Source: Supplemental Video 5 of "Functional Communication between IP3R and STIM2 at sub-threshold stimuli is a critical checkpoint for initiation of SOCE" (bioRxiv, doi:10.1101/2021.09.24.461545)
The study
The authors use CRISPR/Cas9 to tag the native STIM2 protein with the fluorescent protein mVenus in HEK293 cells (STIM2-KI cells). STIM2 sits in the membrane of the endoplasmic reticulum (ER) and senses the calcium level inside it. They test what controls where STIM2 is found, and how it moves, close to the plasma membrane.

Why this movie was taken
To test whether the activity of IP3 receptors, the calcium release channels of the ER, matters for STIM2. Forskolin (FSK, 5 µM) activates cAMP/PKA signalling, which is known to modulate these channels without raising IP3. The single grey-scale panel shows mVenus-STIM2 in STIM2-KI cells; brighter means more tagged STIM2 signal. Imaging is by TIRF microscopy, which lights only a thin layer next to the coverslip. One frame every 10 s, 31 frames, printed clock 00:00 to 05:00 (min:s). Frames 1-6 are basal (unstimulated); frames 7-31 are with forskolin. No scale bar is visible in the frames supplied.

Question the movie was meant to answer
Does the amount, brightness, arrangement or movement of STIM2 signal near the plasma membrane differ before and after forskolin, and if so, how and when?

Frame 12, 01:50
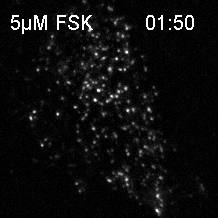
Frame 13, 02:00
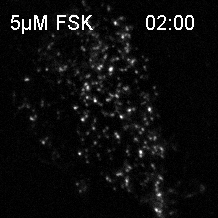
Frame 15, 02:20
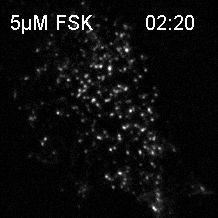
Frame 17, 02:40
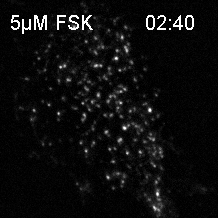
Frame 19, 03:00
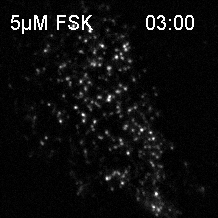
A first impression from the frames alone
One STIM2 site empties and refills at the same place at least three times, on a scale of about a minute. The frames show a compact cluster bright at 01:40-02:30, weak at 02:40-02:50, bright at 03:00-03:40, nearly gone at 03:50, back at 04:10-04:20, weak at 04:30-04:40 and bright at 04:50, always at almost the same position. Tagged junctions usually suggest a simple capture or release state. Repeated refilling suggests a durable ER-plasma membrane contact whose STIM2 load cycles. Inference: a nearby IP3 receptor cluster could lower ER calcium locally and recruit STIM2; entry or refilling would then release it, forming a small local feedback loop. The dips are not regular enough, and too few, to call this an oscillation. ER lifting out of the TIRF layer could mimic it.

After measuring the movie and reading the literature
One STIM2 spot dims and brightens repeatedly
One bright STIM2 cluster under the cell surface dims two- to threefold and recovers three times in about three minutes without vanishing; many, mostly dimmer, spots in the same cell do likewise, as do dim spots in one cell lacking and one depleted of IP3 receptors, so nothing here shows a local calcium feedback loop.

First, what cannot be concluded. There is no ER marker, junction marker or calcium signal, so cause is untested. Neither receptor-poor movie has a site as bright as this one, so the proposed IP3 receptor loop is unsupported, not excluded.

What is seen is one site in one cell. One of the brightest STIM2 spots appears after forskolin at about x=109, y=68 and stays from frame 10 to the end. Its brightness falls and recovers three times: 131 to 37 to 110, 110 to 40 to 108, and 108 to 52 to 117. Constant artificial spots in the same cell vary by 4-7% against 31% here, and the rest of the cell does not dim at frames 17 and 24. 'Empties' is wrong: the minimum is 37 above background. 'About a minute' is not established: shuffled frames give three cycles 42% of the time, and after detrending the count is 2 or 3 depending on method.

In this cell 49 of 98 recurrent sites show three or more cycles. That makes the behaviour common, with limits. Among sites of mean brightness above 50 it is 3 of 11 others, and none is as bright as the target. Random positions with a peak above 60 score 91 of 298, below the recurrent sites; an earlier sample of 34 of 69 overstated this. So the first reader's refuting test is not cleanly met.

Across movies, dim sites cycle without receptors: at brightness 15-30, 8 of 18 in the receptor-null cell and 18 of 24 with receptor knockdown, against 24 of 49 here. Over-expressed STIM2 in a wild-type cell is steady: 0 of 150, or 4 of 150 detrended. The rescued cell gives 8 of 150, or 31 of 150 detrended. Expression, display gain and brightness are confounded, with one cell each, and noise alone gives 17% in the knockdown movie.

The best reading is irregular turnover of STIM2 at a durable position (about 60%, inferred), with ER movement in the TIRF layer as main rival (about 25%) and the receptor loop at about 10%.

The paper plots population averages and two-frame overlays and says immobile clusters keep similar amplitude; its discussion infers transient receptor release with refilling. No single-site trace was found. The nearest paper opened, PMC5686115, shows calcium puffs revisiting fixed sites. What remains new is a modest caution: a fixed place need not mean a steady STIM2 signal.

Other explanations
1. ER patch moving axially in the TIRF field, about 25%. For: fixed position and partial dips; signal within 9 px falls from about 9000 to 5150 by f17 and does not reappear beside the spot. Against: 5 sites within 15 px do not co-dip (r=-0.23; small n). Not tested directly.
2. Local IP3R release / Orai refill loop (first reader), about 10%. For: FSK lowers ER calcium in wild-type and KI but not IP3R-TKO cells (Fig. S5) and over immobile clusters (Fig. 5F,G); puffs revisit sites (PMC5686115). Against: dim sites cycle without IP3Rs (8 of 18) or with siIP3Rs (18 of 24), although constant dim spots in the siIP3Rs movie falsely score 17% (0% in IP3R-TKO); no period; reported puffs last about 200 ms, far shorter than these dips. Not excluded for bright sites, which are missing from both receptor-poor movies.
3. Focus, bleaching, clipping, or two overlapping puncta, about 5%. Clipping hides peak heights; the cell-wide level is 0.78-0.84 at f28-29 and adds to the third dip; a shifted centre or satellite appears in f15-16 and f20-22.

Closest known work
Nearest opened: PMC5686115: native IP3Rs, mostly mobile, a few immobile ones beside ER-PM junctions; 295 puffs at 75 sites per cell. Same: repeated events at fixed sub-membrane places. Differs: calcium events of about 200 ms, not STIM2 load.
PMC9405863 (opened): review describing this study; mobile STIM2 clusters are captured and immobilised near active IP3Rs. Same capture idea; no repeated dimming and recovery in the passages read.
PMC6408583 (opened): STIM1/E-Syt1 contacts by TIRF-SIM, mobile and stationary, corrected for axial movement. Differs: over-expressed proteins and drug-induced store release.
PMC3632088 (abstract only): formation and dissolution of ER-PM junctions in migrating cells.
What is left as new: only the description that a single native STIM2 site can stay in place while its brightness swings two- to threefold repeatedly. No hit reported this in 8 searches of openly licensed papers.

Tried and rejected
Cell-wide focus or bleaching: rejected for f17 and f24, minor share at f28-29. Noise: rejected for the target with pasted constant spots; not fully rejected for dim siIP3Rs sites (17% false positives). Drift: under 1 px. Neighbour co-dipping: not seen, 5 sites. Periodicity: lag-7 autocorrelation 0.49 from 14 points, not interpretable. First analysis of other movies was contaminated by printed labels and replaced. Rising signal as the reason for few cycles in the bright movies: tested by detrending; not the reason in wild-type (4 of 150), partly the reason in rescue (31 of 150). My first statement that random positions refill as often as recurrent sites rested on 34 of 69; the larger sample (91 of 298) withdrew it. Basal versus FSK: 6-7 basal frames cannot score cycles; CV 0.33 basal, 0.33 and 0.29 FSK.

